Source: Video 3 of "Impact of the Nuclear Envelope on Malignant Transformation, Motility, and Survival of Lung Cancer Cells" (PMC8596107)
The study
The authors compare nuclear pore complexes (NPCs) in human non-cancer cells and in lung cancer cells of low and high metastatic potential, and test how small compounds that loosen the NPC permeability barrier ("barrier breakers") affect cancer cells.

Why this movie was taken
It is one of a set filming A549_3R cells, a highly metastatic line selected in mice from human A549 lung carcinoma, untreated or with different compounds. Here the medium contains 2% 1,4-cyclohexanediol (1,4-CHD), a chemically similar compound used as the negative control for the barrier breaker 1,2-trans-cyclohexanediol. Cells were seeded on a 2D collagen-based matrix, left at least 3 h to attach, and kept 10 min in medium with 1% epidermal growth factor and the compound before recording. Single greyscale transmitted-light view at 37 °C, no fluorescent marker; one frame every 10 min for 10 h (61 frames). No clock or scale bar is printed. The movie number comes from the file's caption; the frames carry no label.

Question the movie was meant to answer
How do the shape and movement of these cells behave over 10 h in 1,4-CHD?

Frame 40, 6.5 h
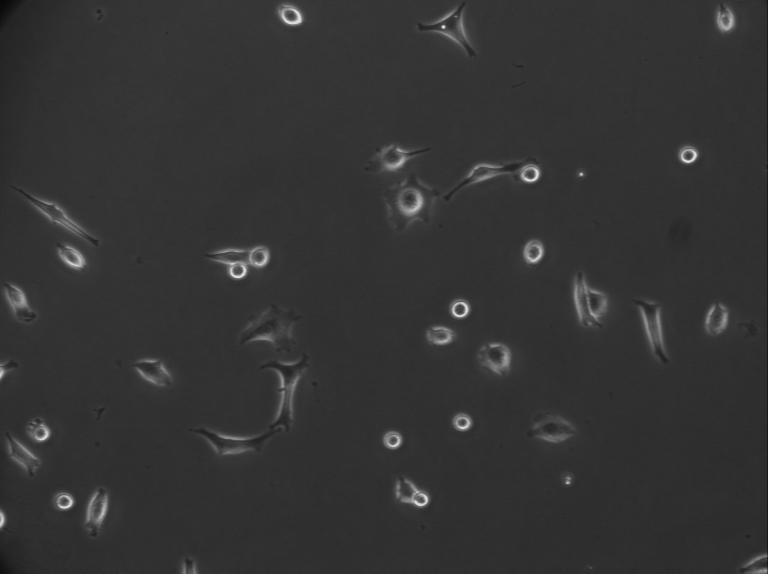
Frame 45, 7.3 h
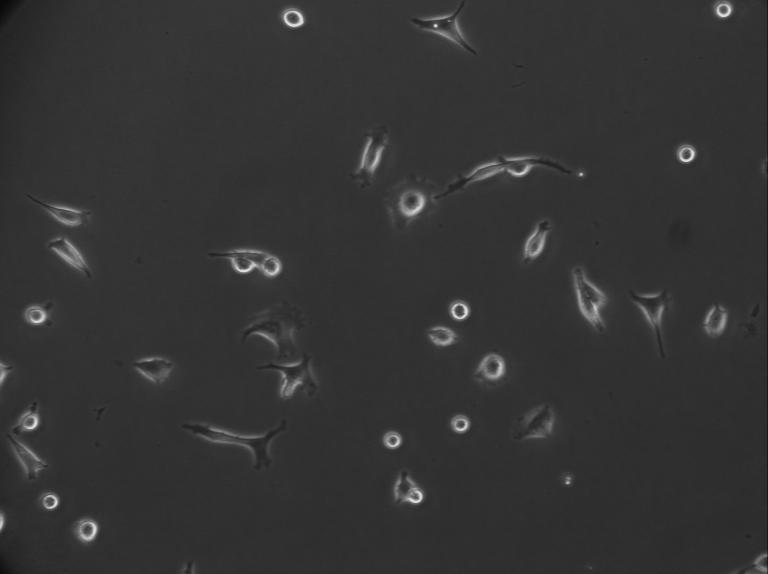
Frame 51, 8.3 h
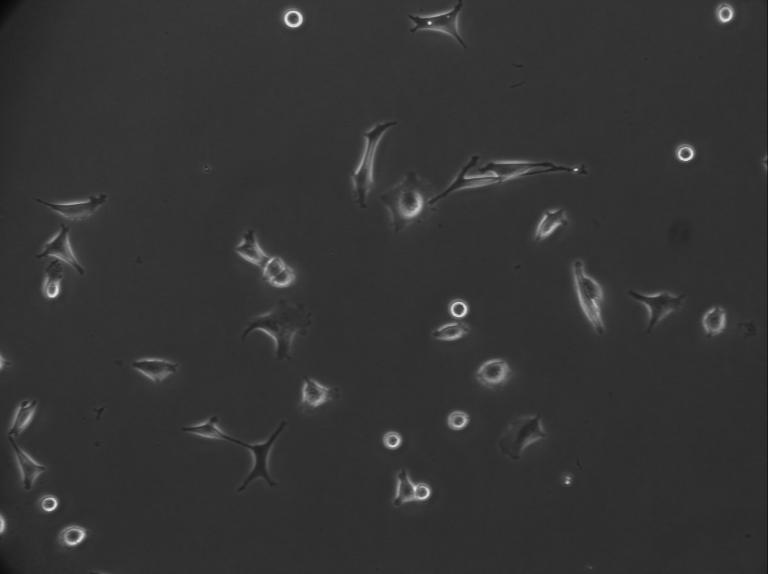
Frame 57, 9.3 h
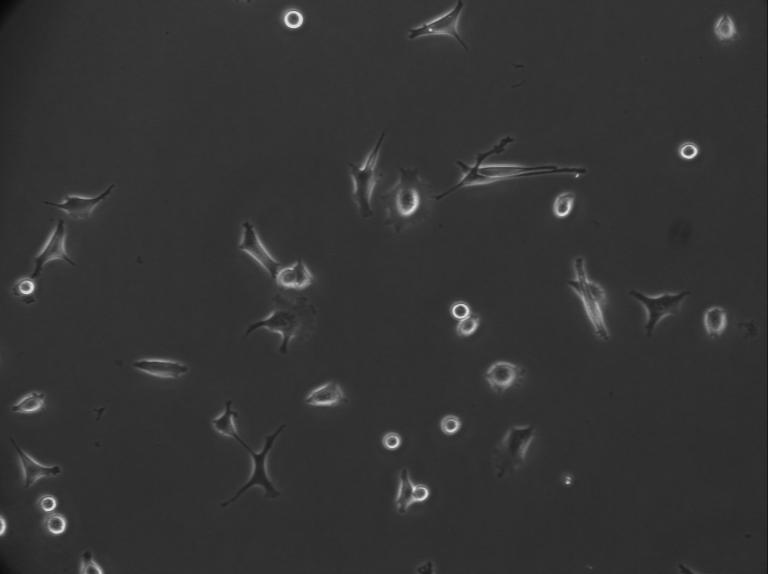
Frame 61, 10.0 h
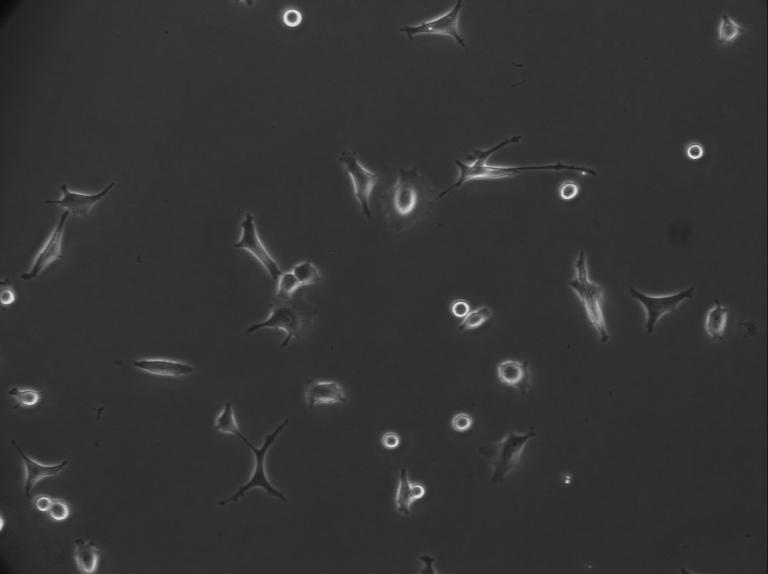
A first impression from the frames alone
A non-dividing cell is drawn into two parts that protrude separately. Seen: one continuous spread cell thins to a strand by about 8.3 h. One part keeps a bright thick body, gives up its outer tip and grows a new arm. The other is unusually flat, with four fixed corners, and lengthens an arm. No rounding or cleavage precedes this. Traction-driven splitting of adherent cells (cytofission) is known, mostly in multinucleate cells. Inference: either a binucleate cell is pulling apart, or the flat part lacks a nucleus and still controls its shape for more than an hour.

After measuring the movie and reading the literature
One cell stretched into two tethered, separately protruding parts
A single crawling lung cancer cell stretches into a thick body and a flat branched part joined by a thin strand, and each extends its own arm over about two hours; two similar strand-linked cells in control movies did not split, one rejoining and one shrinking its far part to a bead.

What cannot be decided comes first. The movie has no DNA or membrane label and stops while the strand is intact, so whether the flat part lacks a nucleus, and whether the cell would have split, are untested.

The event itself is real, in one cell. It starts as an isolated round cell, spreads and never divides in the record. At frames 33-38 it is one V-shaped cell with two arms and one nucleus-like disc. Its right arm touches a neighbour's foot, branches and becomes a flat dark lamella while the thick mass shifts left. By frames 47-48 only a strand joins them. The strand is about 2 px wide and 25-31 px long and is unbroken at the last frame, about two hours later; it does not thin. Meanwhile the body drops its outer tip and grows a new arm, and the flat part lengthens its lower-left arm by about 44 px. The reader's 'four fixed corners' is wrong: of three arm tips, one stays, one grows and one steps outward late.

'Unusually flat' is partly supported. The flat part has weaker halos than the body and than one other spread cell, but its trunk halo brightens as it narrows. My brightness comparison with a star cell in Video S5 was spoiled by a bright neighbour in the crop and is not used. A nucleus-free flat part is favoured over two nuclei because one disc was seen and the trunk narrows, but this is inference.

The control movies give the main evidence on fate. In S5 (1,2,3-hexanetriol), a star cell becomes a flat triangular part and a body joined by a strand, then a dumbbell, then one elongated cell again by frames 60-61. In untreated S1, a cell is drawn into a branched patch, tether and body, and the patch dwindles to a bead. Of three such cells followed, none split, one rejoined, one shrank its far part and this one is unresolved. Arm growth on both parts for two hours was seen only here, which counts against calling it wholly routine. In S2 and S4, with rounded cells, none was seen in sampled frames. Rates by condition were not counted, so a contribution of 1,4-CHD is not excluded, only not required.

The likeliest reading is one cell stretched between competing anchored protrusions. The source paper prints this cell in Figure 5 but does not mention it in the passages read. Rupture of cells into motile pieces by competing protrusions is published for dendritic cells. This is a clear example of a known kind. DNA and membrane labels followed to breakage or retraction would settle it.

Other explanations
Incipient cytofission shedding an anucleate but protruding piece, about 17%: fits the one-sided thick mass and about 2 h of arm growth on the flat side; against, the strand does not thin or break and 0 of 3 followed cells split. Binucleate cell pulling apart, about 4%: only one nucleus-like disc seen and the trunk narrows; cannot be excluded without a DNA label, since a nucleus can be squeezed. Two cells from the start, or a piece torn off the upper neighbour, about 1%: against it, tracking from frame 1 and a continuous outline before and after the neighbour let go. Late cytokinesis bridge, about 1%: no mitotic rounding or cleavage since seeding was seen. A contribution of 1,4-CHD was not tested by rates; it is not required, since untreated S1 has a comparable cell. Imaging artefact: excluded, the shape persists in at least 14 distinct frames.

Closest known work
Nearest opened: PMC7265309 (passages). Dendritic cells without microtubules or Lfc fail to retract competing protrusions, lose coherence and rupture into motile pieces (migratory cytoplasts in more than 25% of Lfc-null cells). Same: competing protrusions of one cell draw it out while both parts stay active. Differs: immune cells, 3D gels or channels, drug or gene loss, complete rupture. What is left as new: one unbroken example in a lung cancer line on 2D collagen-based matrix without such a perturbation. Not opened, abstracts only: PMC10723291, C. elegans distal tip cell fragments during migration without Rac; PMC7500557, says the nucleus may be dispensable for polarity and 1D/2D migration, so protrusion by a part lacking a nucleus would be no surprise; PMC11394378, amitotic division of polyploid cancer cells by nuclear budding, a different event. My cytofission searches returned no direct paper; that traction-driven cytofission is long known in adherent cells is established knowledge, not tested here.

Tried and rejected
S5 star-cell halo comparison: rejected on re-check, because the crop (x 255-345, y 170-280) contains the bright neighbouring cell seen; the earlier claim that the star cell is as flat is withdrawn as a measurement and stands only as a look at the images. The halo range 60-76 comes from one other cell at four frames, not two cells. Fixed-line split of halo brightness: dropped because the body crosses the line. Dark threshold at -8 broke thin parts into pieces; replaced by hand-read strand ends with profiles and a -5 threshold for tips, whose outer-left and upper columns pick up other parts after about frames 53 and 59. First round-cell script failed, redone in a check. A local drift check in a small box gave large late values that I could not attribute, and was not used. The S5 file holds the same 61 frames twice (sampled correlation 1.0), so it counts once. Rates of strand-linked cells per condition were not counted.

